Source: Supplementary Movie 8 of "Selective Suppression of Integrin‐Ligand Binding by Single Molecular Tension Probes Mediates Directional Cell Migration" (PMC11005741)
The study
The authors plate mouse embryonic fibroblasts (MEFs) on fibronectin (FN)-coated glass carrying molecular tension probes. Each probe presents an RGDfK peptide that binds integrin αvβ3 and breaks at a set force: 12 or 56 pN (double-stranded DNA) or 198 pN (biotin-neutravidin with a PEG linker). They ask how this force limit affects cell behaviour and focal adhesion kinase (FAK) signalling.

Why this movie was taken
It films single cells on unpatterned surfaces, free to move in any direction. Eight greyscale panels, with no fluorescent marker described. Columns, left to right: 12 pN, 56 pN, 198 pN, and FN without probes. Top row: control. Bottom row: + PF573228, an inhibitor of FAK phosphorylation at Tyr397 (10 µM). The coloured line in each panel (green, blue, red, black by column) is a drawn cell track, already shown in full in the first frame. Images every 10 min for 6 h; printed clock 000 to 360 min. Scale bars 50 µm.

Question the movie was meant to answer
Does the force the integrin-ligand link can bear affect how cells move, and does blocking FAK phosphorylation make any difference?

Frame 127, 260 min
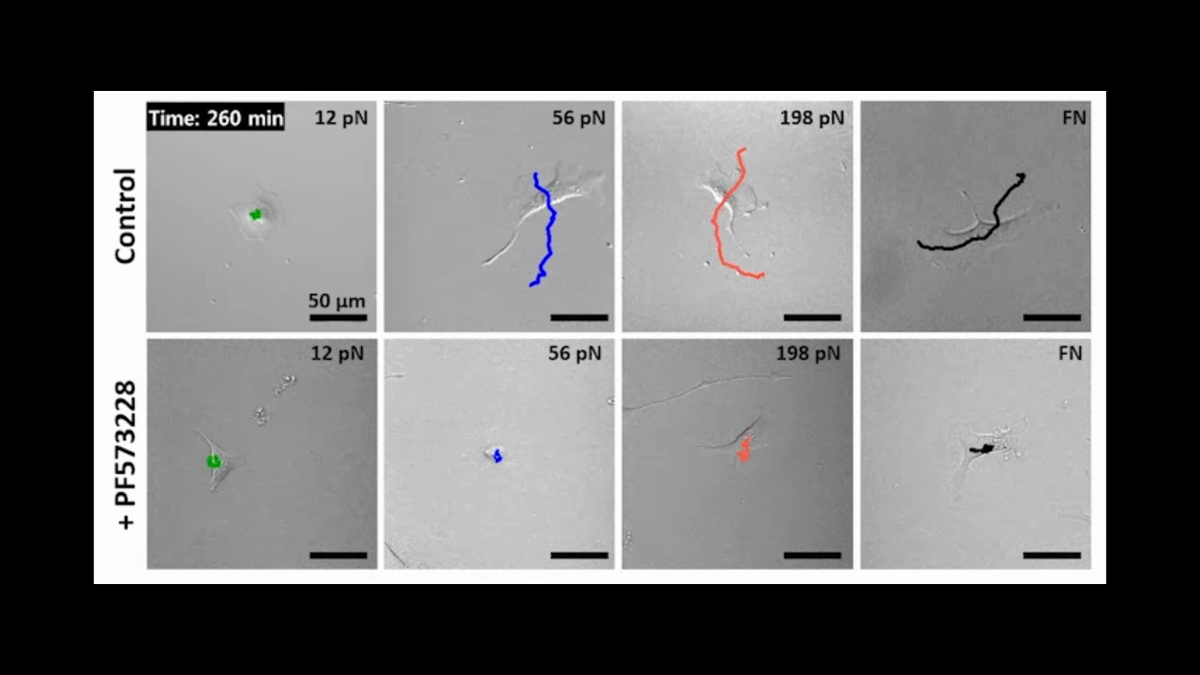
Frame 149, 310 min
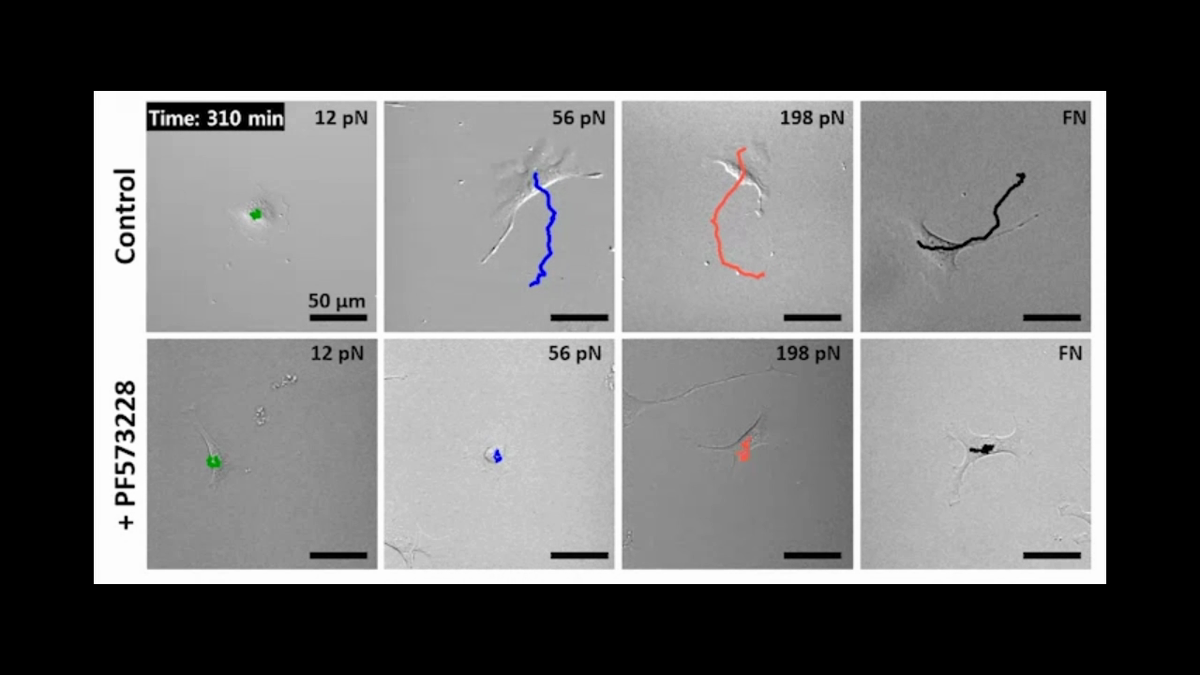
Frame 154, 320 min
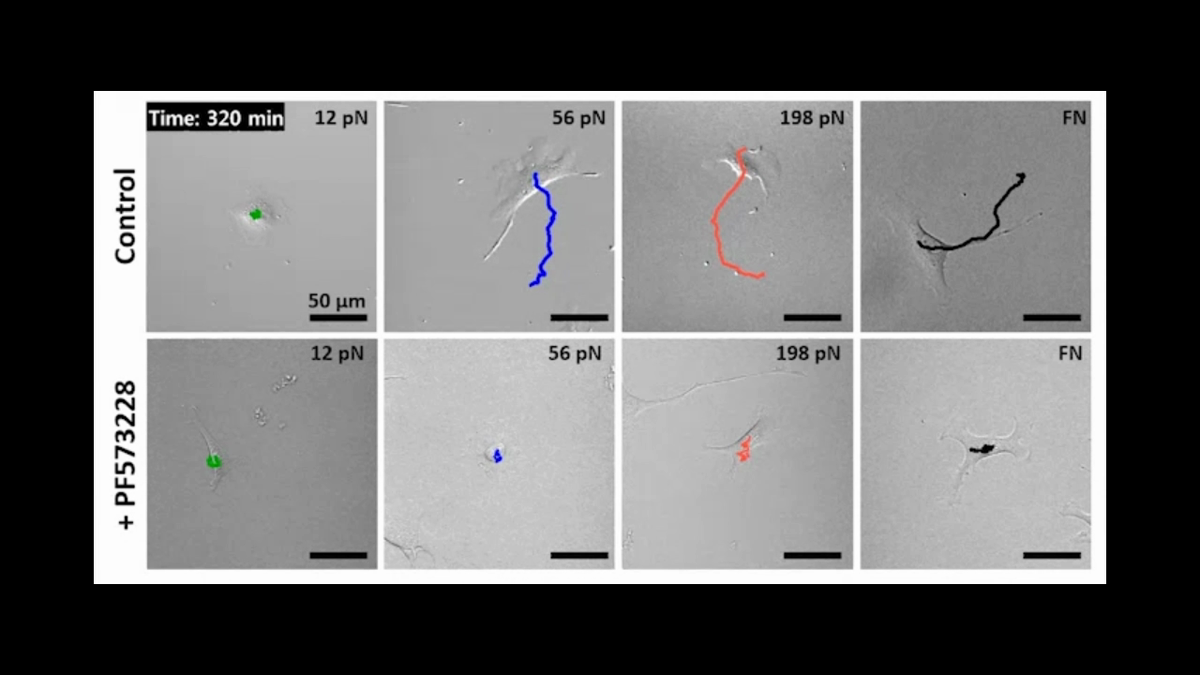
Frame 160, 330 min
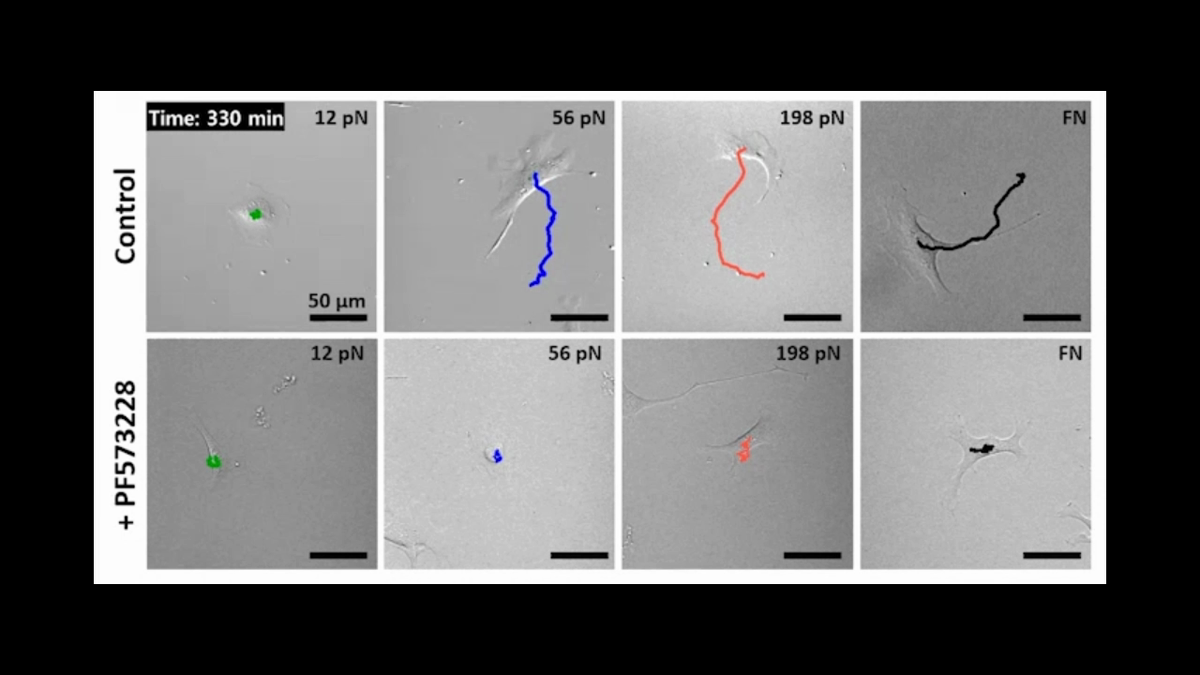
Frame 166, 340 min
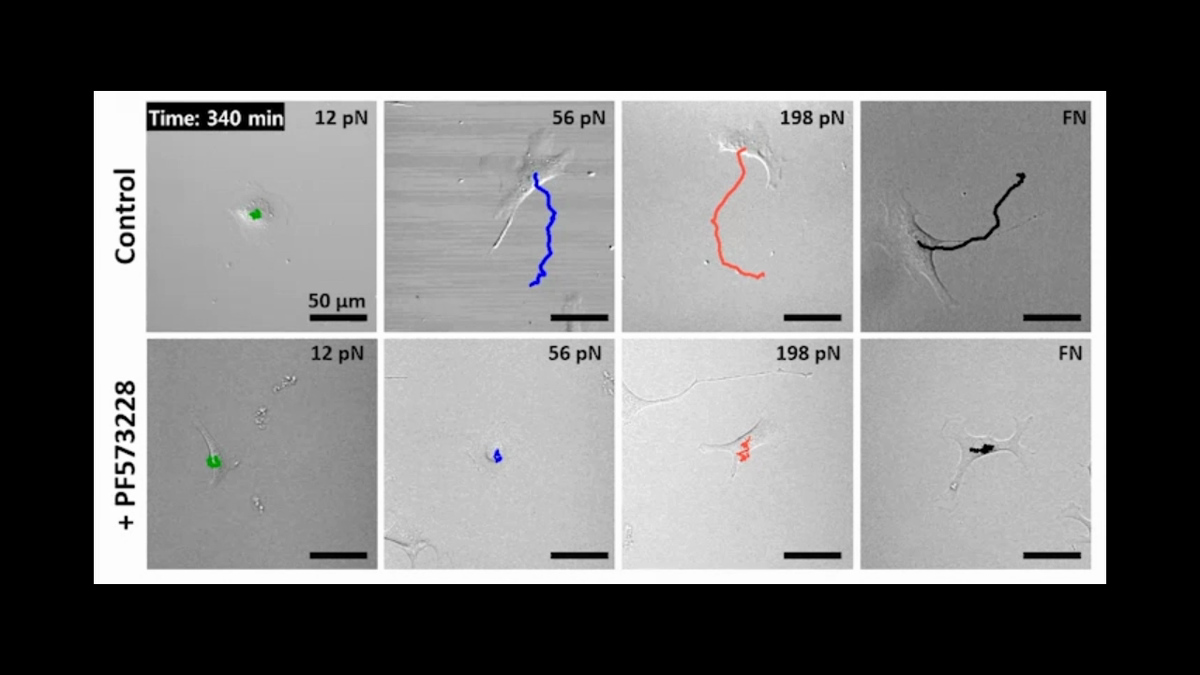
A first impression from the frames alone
A piece of the broken tail follows the cell after apparent severing and may be taken back. Frames: at 270 to 280 min a bright rod under 10 µm long lies apart from the body, while a small dot stays where the tail tip was. By 290 min the rod has become a compact object nearly 20 µm away. By 300 min it sits below the rear point of the cell, apparently on a stalk. At 330 min it is no longer separate and the tail reaches toward that spot. The beads abandoned earlier did not follow the cell. Inference: a tether too thin to see still tows it and the cell reabsorbs it, or the fragment reseals and crawls briefly. Other work shows that enucleated keratocyte fragments can move on their own.

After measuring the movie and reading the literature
A dragged tail bead that only looked severed
A bright lump behind one crawling mouse fibroblast looks cut off and then seems to follow the cell, but a thin strand joins it to the cell when it moves; whether it came loose later, for about 20 minutes, this movie cannot say.

The main weakness first: this is one event in one cell, imaged every 10 min, and at 310-320 min no secure link joins the object to the cell (0 of 2 images).

A crawling fibroblast pulls its unreleased rear into a thin strand. The strand can bead up, then either snap and leave beads on the glass or recoil into the cell. The first reader thought a cell on 198 pN probes lost a piece of tail that then followed it and was perhaps taken back. I asked whether the piece was free when it moved.

The object is real. A rod of about 6-10 µm lies behind the body at 270-280 min. By 290 min it is 17.5 µm away, and by 300 min it hangs below the rear. Nearby abandoned beads stay within about 2 px, so this is not drift.

Severing before that step is not supported. At 280 min a line of relief 7.2 joins tail and rod (background maximum 5.6; maximum beside an isolated bead 6.1). Among 24 directions round the rod it appears only toward the tail. At 300 min there is a clear stalk, 21.2. The track the tip had vacated by 280 min gives 0.7, equal to background. The evidence is weaker elsewhere. At 270 min the tail-rod line does not pass the highest background line, and half of the rod-tip line could be halo. At 290 min the cell edge is too close to judge. So a secure link is seen in 2 of 4 images, but these lie on either side of the step. That the fibre shortened and carried the swelling is inferred.

One FN cell gives a comparison: a swelling slides about 28 µm cellward in 20 min along a visible fibre with a fixed tip bead. Attached swellings also occur in one Movie 9 cell.

Later events stay open. At 320 min relief between tail and object is 2.7, within background. At 330 min a process ends at the object's place, and at 340 min it is gone. Either a strand was below detection, or the piece broke off and was recovered. Breaks do happen here, since beads are left on 198 pN and FN, but those beads stay put.

The paper uses the movie for tracks only. Moving and shrinking swellings on retraction fibres are described in PMC9950420, the nearest paper opened. What would be new, loss and recovery by the same cell, is not established. Membrane continuity and cause are untested.

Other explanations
1. Break between 300 and 310 min, object waiting on the glass, later recovered by the same cell (about 25%). For: no link at 320, little movement after 290, the 330 process ends on its position, other beads in this movie do detach. Against: a stalk is clear at 300; a strand below detection or out of focus looks the same; other abandoned beads (two at 198 pN, one on FN) stayed in place and were not recovered.

2. The fragment crawls by itself (about 3%). For: the 17.5 µm step. Against: lines to the cell at 280 and 300; no lamella seen; little net movement at 290-320.

3. Unrelated debris, or different objects at different times (about 10%). For: shape changes between every image, 10 min gaps, and a bright floating body appears only at 290 near (765, 185). Against: it starts on the tail's bulge and sits on a stalk at 300.

4. Drift, splice or display artefact (<2%). Against: beads stable within about 2 px.

5. Lines are halo or compression around bright objects. Tested in a check: explains the near half of the 270 rod-tip line and may explain 290; does not explain 280 or 300.

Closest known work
NEAREST: PMC9950420 (opened). Same: small membrane puncta move along retraction fibres of living cells, merge, swell to several µm or shrink back; swellings move along pulled tubes. Differs: labelled NRK and MGC803 cells, migrasome focus; no swelling shown reeled in with a whole tail.

PMC5674152 (opened): fibres break and migrasomes stay stuck to matrix. Same: fits the left-behind beads. Differs: not retrieved.

PMC7617726 (opened at passages): review; pre-migrasomes shrink back into fibres; pearling under tension.

PMC7842960 (opened at passages): cells fragment through failed rear detachment under a bacterial effector. Differs: true fragmentation.

PMC10881163 (abstract only): fibroblast tails retract irregularly and abruptly.

PMC4650581: not available.

What is left as new: only the possible loss and recovery of a piece by its own cell at 300-330 min, which this movie does not establish. I did not find it in the papers opened; the search covered only open titles and abstracts.

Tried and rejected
Fixed-path line test at 270 missed the rod-tip line (1.6); repeated with an equal endpoint search on controls. The earlier statement that a thread is visible throughout 270-300 was narrowed after the halo test: secure at 280 and 300 only. The 310 line was not counted, because its direction is wrong and the scan is ambiguous. Automatic FN peak-finding was contaminated by track and cell edges. Movie 6 set aside as too coarse. No probe-force claim: one cell per condition.

